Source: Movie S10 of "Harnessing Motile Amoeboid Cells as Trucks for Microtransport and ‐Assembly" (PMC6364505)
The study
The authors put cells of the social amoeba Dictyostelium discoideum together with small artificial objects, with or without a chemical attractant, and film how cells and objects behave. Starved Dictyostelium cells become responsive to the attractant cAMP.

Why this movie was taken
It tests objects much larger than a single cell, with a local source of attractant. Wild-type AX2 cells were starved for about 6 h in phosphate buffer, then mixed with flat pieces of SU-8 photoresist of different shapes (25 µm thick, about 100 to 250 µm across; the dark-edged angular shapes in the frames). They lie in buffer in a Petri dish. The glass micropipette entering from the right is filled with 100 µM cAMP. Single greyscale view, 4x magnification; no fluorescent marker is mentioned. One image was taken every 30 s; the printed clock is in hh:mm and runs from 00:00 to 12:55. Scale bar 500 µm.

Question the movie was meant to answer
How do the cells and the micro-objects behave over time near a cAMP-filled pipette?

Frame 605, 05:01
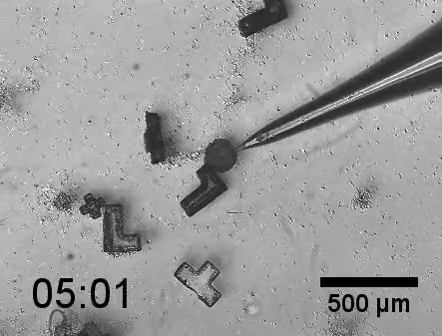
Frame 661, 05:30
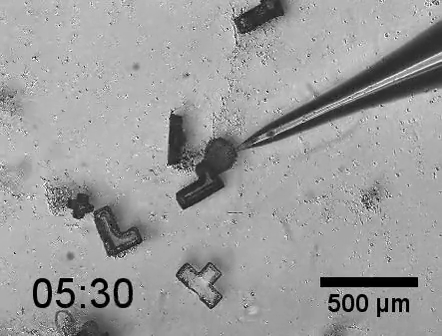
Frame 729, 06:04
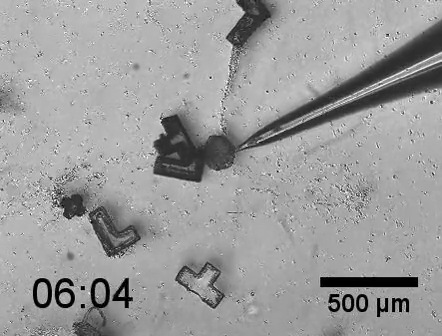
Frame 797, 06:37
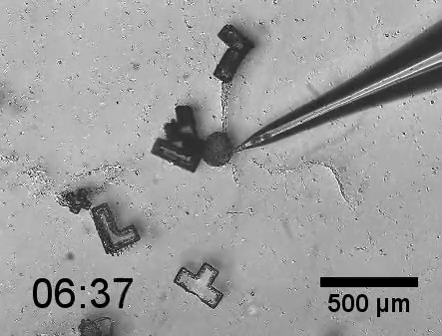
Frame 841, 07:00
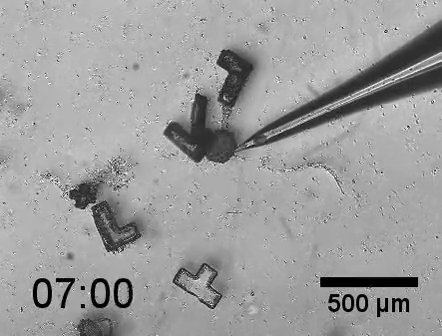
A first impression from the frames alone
A second wave of recruitment reaches nearer groups first, long after the first aggregation ended. Seen: after the first streams break up (about 02:30-03:00), new cell links form in sequence: from the T's cells around 04:48-05:01, from the cells above by 05:42-05:54, and from the right-hand and cross-side cells around 06:16-06:37. The link to the cross itself matures only at 07:22-07:42. Nearer groups respond first. In three cases the satellite dissolves into loose cells before forming a stream. Established: cAMP diffusion and relay cross these distances in minutes, far faster than this sequence. Inference: the delay may reflect cells regaining sensitivity, slow loss of local competing centres, or a slower secreted factor. Dissolution may be a required step that frees cells from their own centre.

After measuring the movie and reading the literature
Loose amoeba clumps reopen and stream in later
In one film, after amoebae had gathered at a chemical source, six leftover clumps loosened and four of these sent cells in later, while a seventh came in without dissolving; whether nearer clumps truly respond first, and why, is untested.

Limits first. One film supports the timing. There is no pipette-free match, no cAMP image and no replicate for distance, so cause is untested. Loosening times are read by eye.

Starved Dictyostelium cells stream into a mound at the cAMP pipette, and the streams break at about 02:30-03:00, leaving clumps behind. The first reader proposed a second wave reaching nearer clumps first, each dissolving beforehand.

Late recruitment is real. The image is steady. Six of seven clumps followed loosened, and four of those six later sent cells to this mound; two were not seen to. The clearest, about 780 µm to the right, is a ball until about 04:25, loose cells by 06:00 and a joined stream by 06:36-06:54. Its front moves at roughly 13 µm/min, plausible for crawling.

The wave is less clear. The group above never stopped sending cells, and its 05:42 link re-forms one seen at 04:42. The seventh clump, on the dark L piece, crossed intact between 03:18 and 04:12, so dissolving is not required. The cross clump kept a dense core while shedding a halo.

Distance evidence is mixed. The three measurable link onsets, T, right and cross, are in distance order, which chance gives one time in six. Among the reader's four groups loosening also leans that way (rho 0.8, n=4). Over all six clumps it does not reach significance (rho 0.37, p=0.47), and a clump near 960 µm loosened about 03:00. One of those times, for the group above, could be as late as 4.3 h, which lowers the correlation. Six clumps can neither show nor exclude a gradient.

In S9, with laser-released cAMP, one ball opened into a star and rejoined a stream within about 22 minutes. S9 cannot test distance, and S4 and S8 cannot test the behaviour.

I favour competition between centres at about even odds: small clumps open at their own times and freed cells join the strongest remaining centre. The reader listed this among three causes. Recovery of sensitivity and a slow factor remain open at lower odds.

The source paper reports clusters carrying objects to the pipette and shows four time points, but not loosening or timing. The other paper opened concerns moving mutant mounds. Nine searches gave no equivalent, mostly judged from abstracts. This is a modest new case of ordinary aggregation. The needed test is many clumps, with and without a pipette, scoring loosening and arrival separately.

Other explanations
1. Travel time plus trickle of late arrivals: 18%. For: right front roughly 13 µm/min; above group sends cells throughout. Against: the right clump waited as a ball for over an hour.
2. Sensitivity regained with distance from the pipette: 13%. For: 3 of 3 link onsets in order, rho 0.8 in the reader's four. Against: rho 0.37 over six; the intact clump arrived in the pause. Untested: no receptor or cAMP image.
3. Slow secreted factor: 8%. For: same ordering. Against: same six-clump result. Untested.
4. Change in pipette output or a disturbance: 8%. For: output not monitored. Against: no drift or jump, onsets spread over hours.
5. Dissolution as a required step: 3%. Against: 1 of 7 came in intact, and the cross clump kept a dense core.

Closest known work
Nearest opened: PMC6364505 (source, opened). Same film; reports clusters carrying objects to the pipette and, for S9, small clusters merging into streams. Left as new: clumps loosening before cells join, and their timing.
PMC3783435 (opened, matched passages only): mobile mounds in dhkD-null cells; whole mounds move as here; differs in mutant, with no loosening into cells in the passages read.
Abstracts only, not opened: PMC6408547 (spontaneous centres at high density), PMC10865387 (about 6 min cAMP waves set territories), PMC6478855 (cAMP waves persist in mounds), PMC5396852 (long-range communication in aggregation). They give background; none states a distance-ordered second recruitment in its abstract. Nine searches cover open titles and abstracts only, so absence in print is weakly supported.

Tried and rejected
Nearest-first loosening: not shown over six clumps (rho 0.37, p=0.47; about 0.14 with the later time for the above group), though not excluded. Dissolution as required: intact clump on the L. Clean pause between two waves: above group keeps sending cells and a stream remnant still moves in on the right. Block PIV, rms spread, line search: no discrimination. Regular pulsing of satellites: suspected, not shown. S4 and S8 as controls: not usable.

